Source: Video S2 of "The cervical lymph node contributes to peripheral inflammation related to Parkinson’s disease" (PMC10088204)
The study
The authors use A53T transgenic mice (prnp-SNCA*A53T), which overexpress mutant human α-synuclein in the central nervous system. They examine the structure, fluid flow and inflammation of the deep cervical lymph node (dCLN), which receives fluid from the meningeal lymphatics, against wild-type mice.

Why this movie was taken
It is the A53T recording of a pair; Video S1 is the wild type. In an anaesthetised mouse (males, 8 months old in this study), the dCLN was surgically exposed under the objective and the red fluorescent tracer Qdot 605 (4 µl at 1 µl/min) was injected into the cerebrospinal fluid at the cisterna magna. Red shows Qdot 605 signal; nothing else is labelled. Single panel, 5x dry objective. The methods name a Leica SP5 confocal, the results say multiphoton. Images were taken every 30 s for 80 min; this file has about 120 frames, with no clock or scale bar, so its exact time span is unsure.

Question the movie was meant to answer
Does the tracer signal in the node change over time in an A53T mouse, and where?

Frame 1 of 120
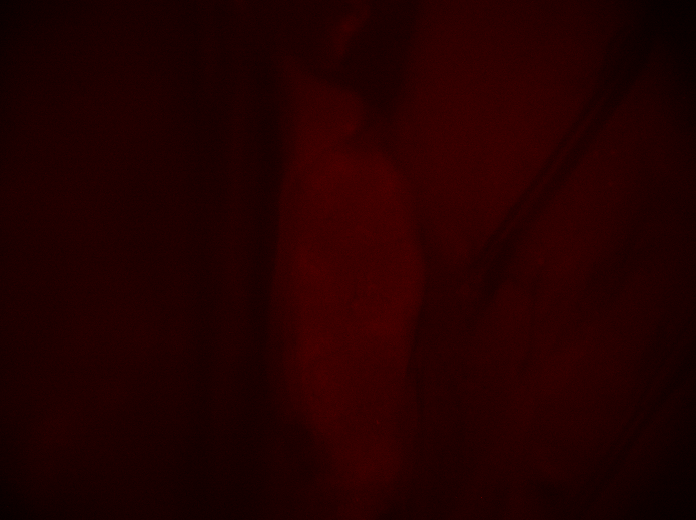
The deep cervical lymph node filters fluid draining from the brain's coverings, and this recording tests how much cerebrospinal fluid tracer reaches it in an A53T mouse. From other work, cerebrospinal fluid solutes enter meningeal lymphatics and leave near the skull base, and collecting vessels carry them to the node. Lymph enters the subcapsular sinus beneath the capsule, then passes through cortical and medullary sinuses to the efferent vessel, while sinus macrophages capture particles. Quantum dots are too large to pass freely into the fine conduits of the lymphocyte-packed cortex, so arriving Qdot 605 should first mark an afferent vessel, the sinus rim or the medulla.

At this point the node shows no clear sign of tracer filling. The elongated body, probably the dCLN, gives only weak, slightly mottled signal, with no bright rim or sharply filled channel. Neighbouring tissue, probably neck muscle, also glows faintly, so much of this baseline may be autofluorescence or scattered light, though a little early tracer cannot be excluded. Darker strands beside the node may be blood vessels, whose haemoglobin absorbs light, or nerves. A small brighter structure near one end could be a lymphatic, but one frame cannot show flow. Later change must be judged against this baseline.

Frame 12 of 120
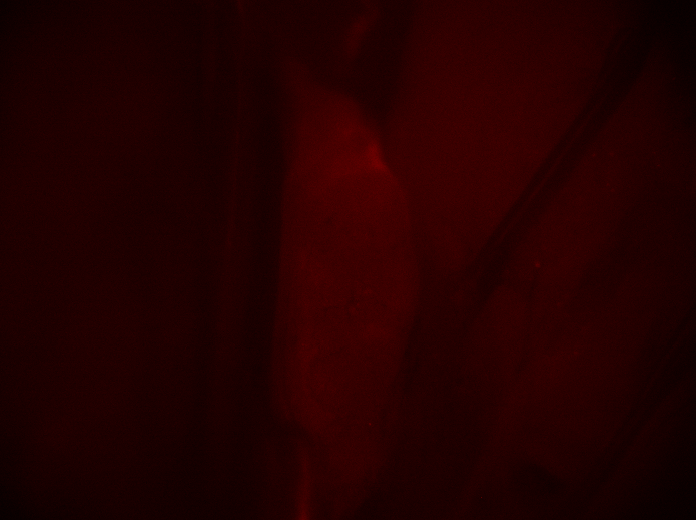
Qdot 605 has probably begun to reach the node through lymph, collecting at one pole rather than soaking in everywhere. A focus appears on the shoulder of that pole by frame 5, strengthens steadily, and by now extends as a curved band across the pole. The band's fairly sharp inner edge fits an afferent lymphatic emptying into the subcapsular sinus, with the cortex beneath excluding particles. Sinus macrophages could be helping to retain the tracer, but cells are not resolved here.

The rest of the node stays near its baseline, which supports autofluorescence or scatter as the source of the early glow. A narrow streak beside the opposite pole also appears by frame 5, and a fainter line develops along the strand flanking the node. Both may be lymphatics carrying tracer, though flow direction is not visible. The tissue shifted early on, closing the notch at the first pole, so movement may have exposed some structures; continued brightening of the focus after that favours real accumulation.

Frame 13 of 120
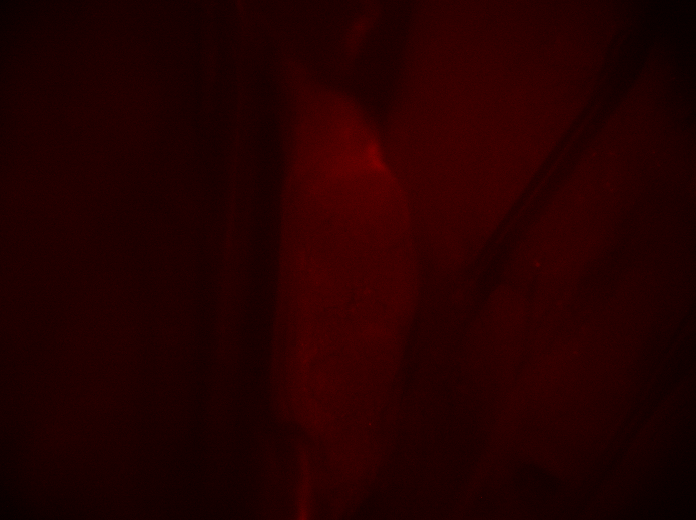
Lymph is still delivering Qdot 605 to the same pole, because the focus on its shoulder gains a little signal without spreading. The focus is almost a tenth brighter than at frame 12, and the band and the tissue beside the focus rise by a similar or slightly smaller share, while the middle and opposite pole stay at baseline. One step of a nominal 30 s is short, but it continues the steady rise that began around frame 5, so slow inflow is more likely than chance variation.

The band across the pole now has a softer inner edge, but this is not good evidence that tracer has entered the cortex, since a small shift in focus, perhaps from breathing, could soften it. Tracer that builds up while staying put fits a lymph entry point or adjoining sinus where inflow exceeds onward drainage. One label cannot show how much of it macrophages are retaining.

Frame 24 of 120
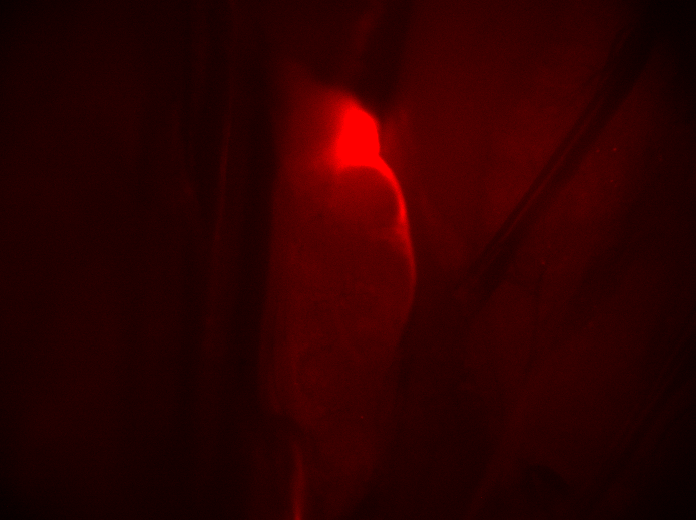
Lymph carrying Qdot 605 is now entering the node in quantity and spreading along its edge, probably through the subcapsular sinus. The tracer first builds up at the pole as a patch with a few brighter spots. These start to clip at frame 19 and merge into one clipped pool by about frame 21, so any further rise there is hidden. A faint rim shows along the adjoining flank by about frame 19, then brightens and thickens from the pole toward mid-node. This order makes the pool a likely afferent entry site, with inflow outpacing onward drainage, although no feeding vessel is visible.

The rim curves around a dark, dome-shaped region, probably a cortical lobule whose packed lymphocytes and sinus lining exclude the particles. By frame 24 a short spur turns inward from the rim, perhaps a trabecular sinus between lobules. The far flank and opposite pole remain unfilled, so delivery is one-sided so far. The streak beside that opposite pole gains only modestly on its surroundings while the pool goes beyond the measurable range, which weakens the case that it is a lymphatic carrying tracer.

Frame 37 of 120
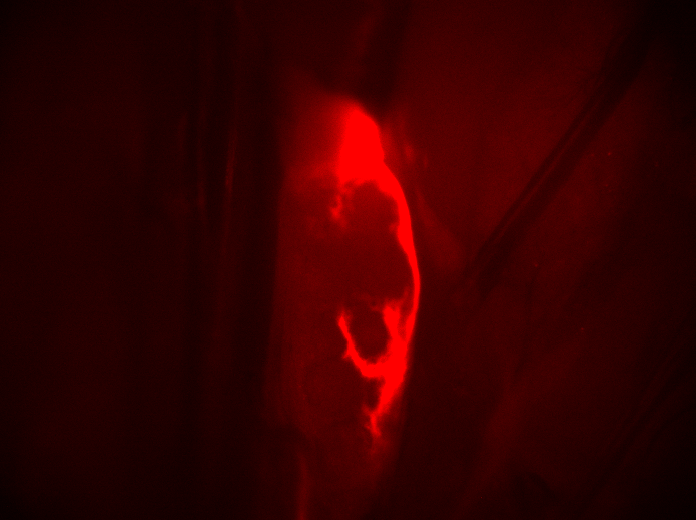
Lymph has carried Qdot 605 from the rim into branching channels inside the node, probably cortical or medullary sinuses. The rim fills past mid-node by frame 26, when a faint loop first shows beside its leading end. By frame 28 the loop is distinct, and it then brightens and thickens largely in place, as expected of existing channels filling. By frame 35 its fine branches have merged, and a new branch runs toward the opposite pole.

The loop surrounds a dark island, probably packed lymphocytes in a lobule or medullary cord that excludes the particles. The ragged margins fit sinuses crossed by reticular fibres and lined with macrophages, which may be trapping tracer, although a surface sinus seen through the capsule could look similar. A second, shorter branch extends inward from the entry pool.

The spur noted at frame 24 has remained a small bulge of the rim, weakening the trabecular sinus reading. The far flank is still unfilled, and no efferent outflow is identifiable.

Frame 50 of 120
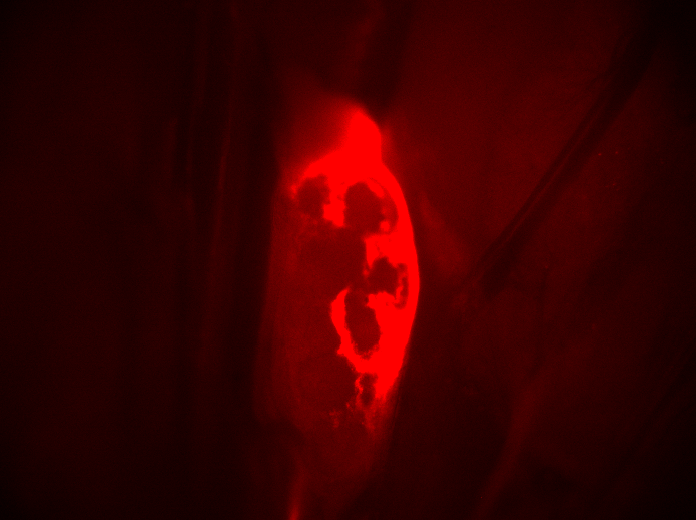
Lymph is now spreading Qdot 605 sideways across the node as well as along its first flank. The pattern changes little until about frame 41, when the entry pool begins to send a band across the pole. The band reaches the shoulder of the far flank by about frame 45 and then thickens there, so filling is no longer strictly one-sided. The short inward branch thickens between two dark islands. From about frames 43 to 45 the mid-node rim also broadens inward, leaving a new dark island beside it by frame 50, while the loop thickens and almost closes.

The rounded islands are probably follicles or lobules whose packed lymphocytes keep particles out. Because the tracer advances as a broad, ragged sheet, the subcapsular sinus seen face-on now seems at least as likely as deep medullary channels.

The branch toward the opposite pole becomes thinner and broken around frames 43 to 46 and partly recovers by frame 50. Such a dip and recovery fits a slight tissue shift or focus change and does not show clearance. Most of the far flank remains unfilled.

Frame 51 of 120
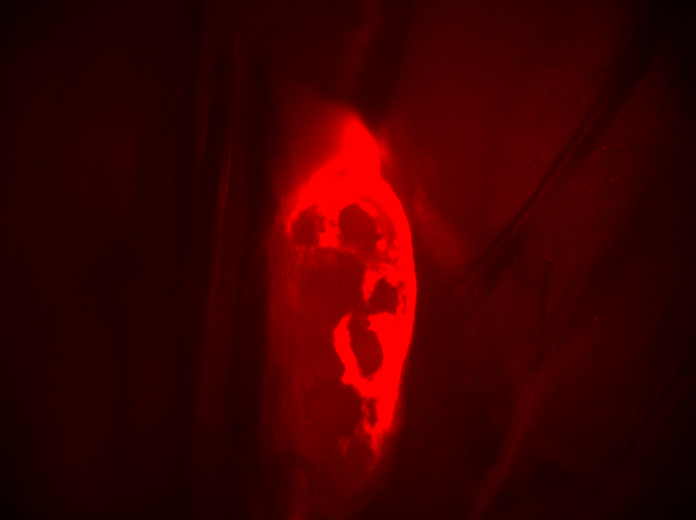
The node has mainly moved in its bed over this single interval, so most of the apparent redistribution of Qdot 605 is not flow. The dark islands, the loop and the leading end of the filled rim shift together toward the opposite pole, while the tip of the entry pool and the neighbouring tissue move much less. Breathing, muscle tone or slight rolling of the node could do this. Because the islands keep their shapes and spacing as they travel, they are probably real particle-excluding compartments of the node, not shadows from overlying tissue.

The entry pool looks longer and its band across the pole thicker, probably because the pole has stretched or tilted into view. A fine line now links the short inward branch toward the first flank, edging the large unfilled central region; it may be a narrow sinus, newly filled or newly in focus. The mid-node patch looks more broken, which need not mean tracer loss. Most of the far flank is still unfilled.

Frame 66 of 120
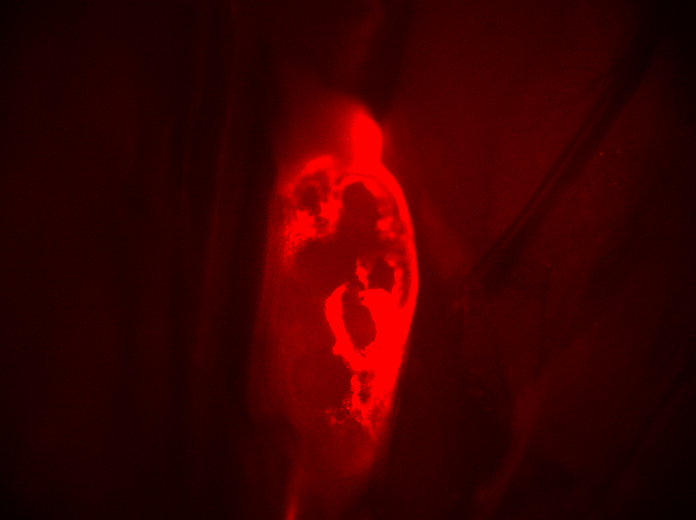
Tracer-bearing lymph is now accumulating at the far shoulder of the node while the entry pool shrinks, so delivery there may be slackening as Qdot 605 moves onward or is trapped. The node springs back almost at once, by frame 52, and after a smaller jolt at frame 53 it lies still from frame 55. From then on the far-shoulder patch keeps brightening and spreads along the far flank toward the opposite pole, which is good evidence of real accumulation. Over the same still period the clipped part of the entry pool loses over a quarter of its area and the polar band thins, so this loss is not explained by visible movement, although a slow focus change at the pole is possible.

The far-shoulder patch and the fringe near the opposite pole, which also brightens, are finely speckled, as expected if particles lodge in a reticulum-crossed sinus or in macrophages, although single cells are not resolved. The loop stays bright around its dark island, so the tracer is held or replenished there.

The fine line linking the inward branch to the first flank fades once the node returns, so the displacement probably brought it into view. The streak beside the opposite pole gains little against its equally rising surroundings, so it is still not shown to be a lymphatic.

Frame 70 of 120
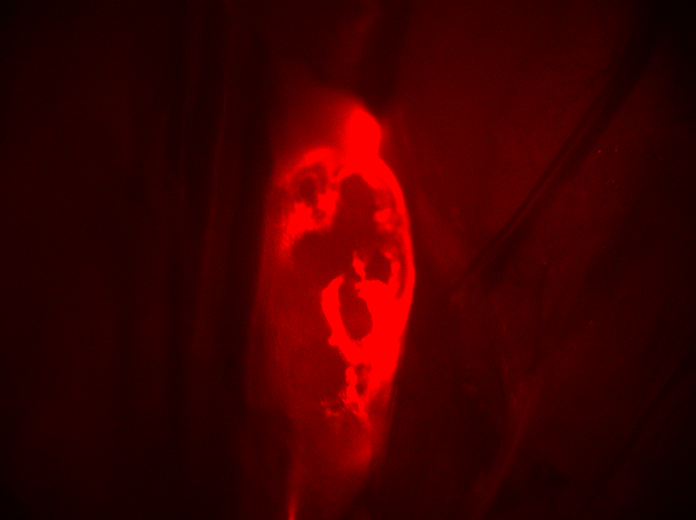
The node holds its Qdot 605 in an almost fixed pattern, so filling has slowed to a level barely resolved here. From frame 66 to 69 the loop and the first-flank rim keep their outlines, and the tracer enters neither the dark islands nor the large central region. The far-shoulder patch and its extension along the far flank gain only a few per cent. This fits particles trapped in sinuses, probably partly by macrophages, but inflow matched by outflow would look much the same, and clipping hides changes in the brightest parts.

The one clear change comes at frame 70, when the node shifts slightly and the far-shoulder speckle blurs, pointing to a small tilt or focus change. The entry pool and its junction with the rim look broader in that same step, so this is not good evidence of a new pulse of lymph. The streak beside the opposite pole also brightens in that single displaced frame, so movement alone can change it, and efferent drainage remains unproven.

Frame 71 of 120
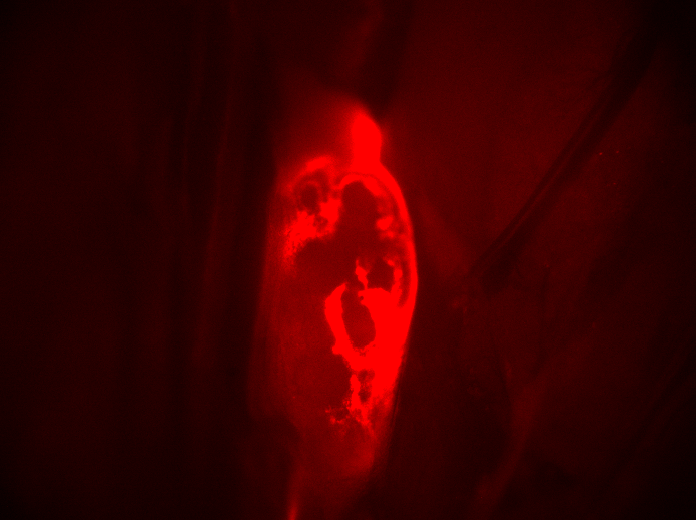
The node has rocked back toward its earlier position, and its Qdot 605 has not measurably advanced over this interval. The loop, islands and rim move together slightly toward the opposite pole, the far-shoulder speckle sharpens again, and the entry pool and its junction with the rim narrow. This quick reversal supports reading the broadening at frame 70 as tilt or refocusing rather than a pulse of lymph.

With the pole in better focus, a thin dark line separates the outer rim from an inner band capping the dark dome, and a similar gap persists along mid-flank. Tracer therefore probably occupies two adjacent spaces: perhaps an afferent vessel running over the capsule and the subcapsular sinus beneath it, or the subcapsular sinus and a deeper one. The single label cannot decide between them, so calling the whole rim subcapsular sinus was too simple. The islands and central region still exclude tracer.

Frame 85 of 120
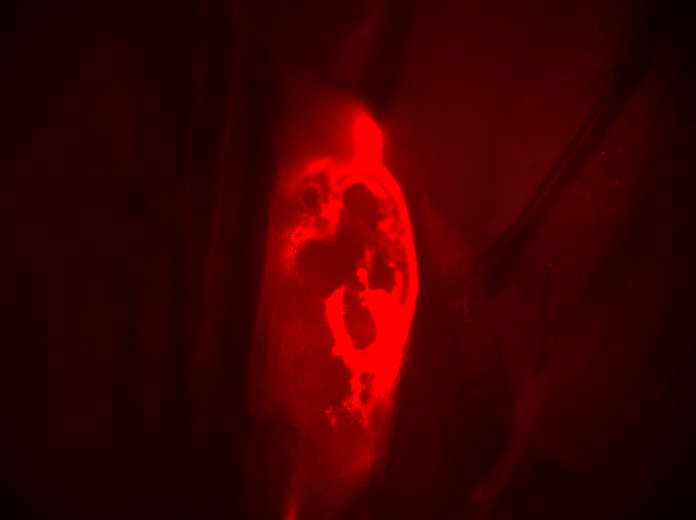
The node's movement reveals a fine tracer-filled channel crossing the interior. A thread begins at the inward branch by frame 73, and by frames 76 to 80 it links that branch to the first flank and to the small projection above the loop, before mostly fading by frame 83. Tissue beside the node shifts as the thread appears and returns as it fades, and the far-shoulder speckle blurs in between, so a change of tilt or depth is more likely than a pulse of lymph filling and emptying it. Because a similar line appeared when the node was displaced at frame 51, it is probably a real narrow sinus running between lymphocyte-packed lobules, at a slightly different depth from the speckle.

By frame 85 the node is back in its frame 71 position, which allows a fair comparison. The far-shoulder patch is dimmer, most clearly at its outer part, and the opposite-pole fringe is a little thinner, while the patch reaches about as far along the far flank as before. Some tracer may be leaving the shoulder, although slight refocusing remains possible. The projection above the loop reaches a little farther and faint mottling persists near the first flank, perhaps slow filling. The loop and its island are unchanged.

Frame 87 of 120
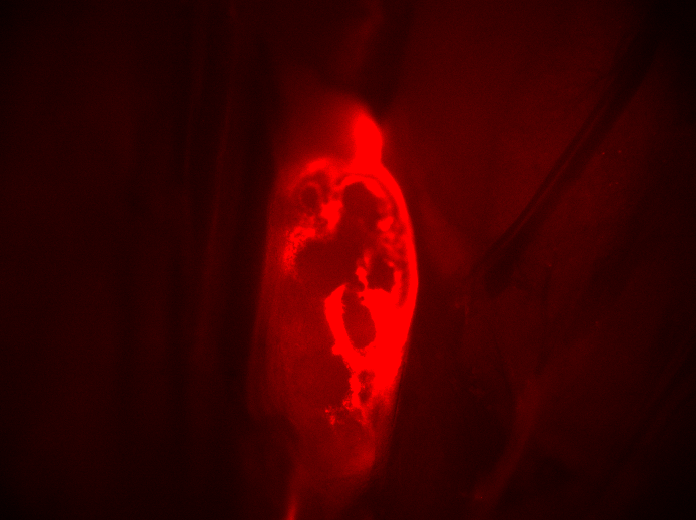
The node holds its Qdot 605 in the same compartments, with no measurable advance or clearance over these two steps. At frame 86 the entry pool and polar rim broaden, and the dark line between the outer rim and the inner band is largely lost near the pole. By frame 87 the line is back and the pool is narrow again. Such a quick reversal matches the rocking seen at frames 70 and 71, so it is better explained by tilt or refocusing than by a pulse of lymph. The line's return in the same place also supports two separate tracer-filled spaces along this edge.

With the pole back in focus, a small round island near the far shoulder again shows a thin tracer ring, probably a sinus bordering a lymphocyte-packed lobule or follicle. The mottling near the first flank persists without clear extension, so slow filling there remains unproven. The loop and the unfilled central region are unchanged.

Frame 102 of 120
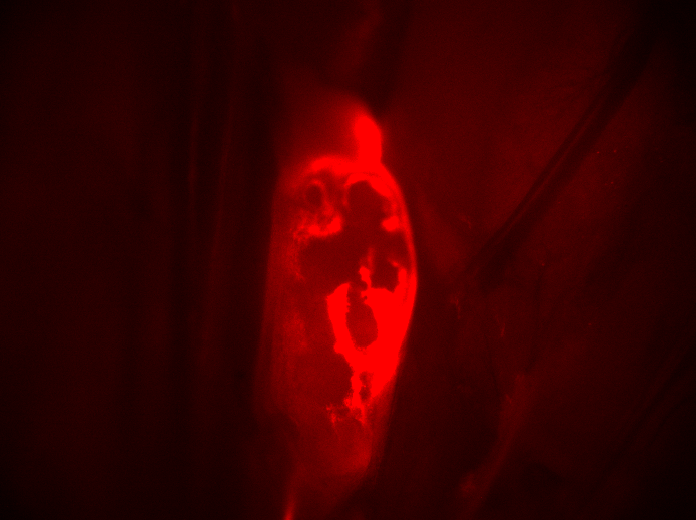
Sinuses nearest the entry pole are slowly losing Qdot 605 while those farther along hold or gain it, so lymph is probably now carrying tracer onward faster than it is replaced. From frame 87 to 97 the node lies still, yet the inward branch, the inner part of the far-shoulder patch and the upper first-flank rim dim by roughly a tenth to a fifth. Over the same frames the speckled tail along the far flank holds or brightens slightly, and a diffuse patch on the far-flank side of the loop becomes a little clearer. Neighbouring tissue keeps its brightness and sharpness, so fading illumination or a general loss of focus is unlikely, although a slow tilt of the pole could contribute. The loop keeps its width around its dark island, and the lymphocyte-packed regions still exclude particles.

By frame 99 the node tilts or changes depth, and this state largely persists at frame 102. The far-shoulder speckle smooths, its tail fades and the mottling inside the first flank shrinks to a compact lump, partly because different depths are now in view. However, the tissue beside the node has moved as it did around frames 75 to 79, when the fine thread across the interior was bright, and this time the thread is almost absent. That comparison favours real emptying of this narrow sinus, perhaps by onward flow. No efferent outflow is identifiable.

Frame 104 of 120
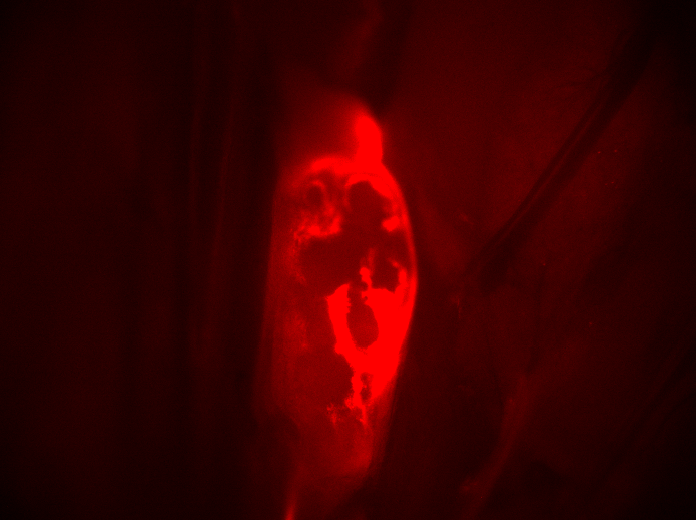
The node is holding its Qdot 605 in the same places, with almost no change over these two steps. It remains close to its frame 102 tilt or depth. The far-shoulder patch keeps its strength and compact inner part, and its speckled tail stays weak, so neither recovery nor further loss of tracer can be shown there.

The mottling inside the first flank likewise remains a compact lump, and the thread across the interior does not reappear. The loop still encloses its dark island, and the central region still keeps particles out, as expected of lymphocyte-packed tissue bordered by tracer-filled sinuses. The diffuse patch on the far-flank side stays faint without spreading over this interval.

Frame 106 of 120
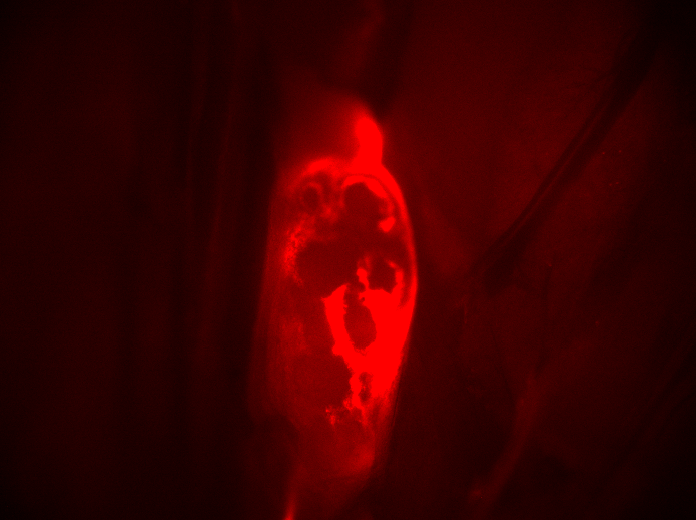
The node returns to its earlier position, after a brief jolt at frame 105, and shows that part of its Qdot 605 has left the sinuses nearest the entry pole. The speckled tail along the far flank comes back to about its strength before the tilt, so that tracer was retained and had only been out of view. The inner part of the far-shoulder patch, compact at frame 104, is weak by frame 106. Refocusing explains some of that step, but the inner patch is also dimmer than when the node last lay in this position around frames 95 to 97, and much of the mottling inside the first flank has not returned. Lymph probably carried some tracer onward from these places, although a remaining small tilt cannot be excluded.

The dark line between the outer rim and the inner band over the dome sharpens again near the entry pole, as expected with the node back in place. The patch's two parts behaving differently suggests they lie at different depths, perhaps a subcapsular sinus and a deeper one. The loop and its dark island are essentially unchanged, and the central region still excludes particles.

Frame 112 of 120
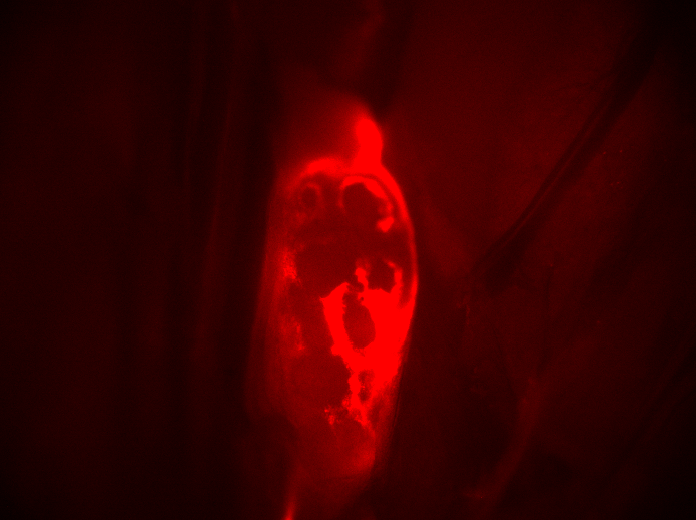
Lymph is probably carrying Qdot 605 along the far flank toward the opposite pole, through a sinus bordering lymphocyte-packed lobules. The far-shoulder patch fades smoothly frame by frame from its entry-pole side, while the speckled cluster beyond it reaches farther toward mid-node, so the bright zone as a whole moves along the flank. Farther on, the diffuse patch beside the loop strengthens from about frame 108 and by frame 112 has become a speckled strip with a sharper edge. Its return in the same region as at frames 95 to 97 makes scatter alone less likely.

The node does not shift over these frames, and the loop, the band over the dome and the tissue outside keep their sharpness, which makes rolling a weaker explanation than onward movement. A slow change of depth at this pole alone cannot be ruled out, and the cluster and strip are not yet joined by a continuous front, so the strip could also be filling by a separate path.

The loop and its dark island are nearly unchanged, consistent with retained or replenished tracer. The central region still largely excludes particles, and efferent outflow remains unproven.

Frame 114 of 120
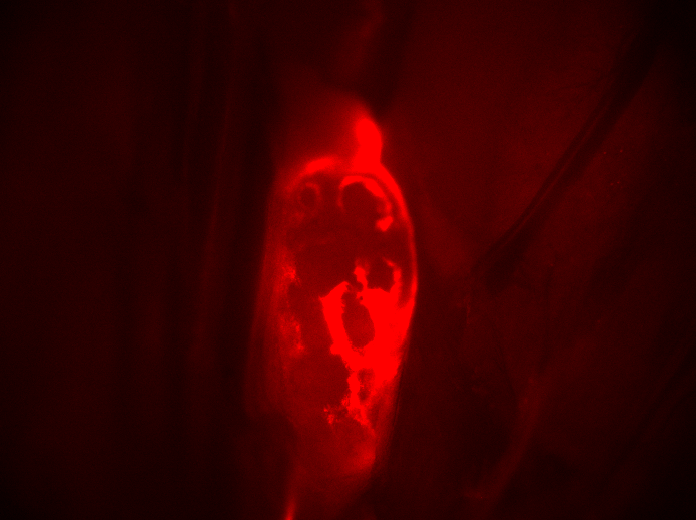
The node keeps its Qdot 605 in the same sinuses, interrupted by another brief movement or focus change. At frame 113 the polar rim broadens, the far-flank speckle smears and the fine bridge at the top of the loop is lost; by frame 114 all three are largely restored. Lymph is unlikely to fill and empty such separate spaces together and then restore the same fine pattern, so this repeats the reversals at frames 70 and 86. The returning speckle fits particles held in place, perhaps in macrophages or on sinus reticulum, though cells are not resolved.

After the recovery, the far-flank strip beside the loop is slightly clearer than at frame 112, while the cluster nearer the entry pole is weaker and its trailing edge lies a little farther along the flank. This continues the trend of frames 106 to 112 and fits slow onward transport, although the movement in between makes this one step weak evidence. A faint arc bordering the central region, perhaps a thin sinus between lymphocyte-packed lobules, shows no clear change.

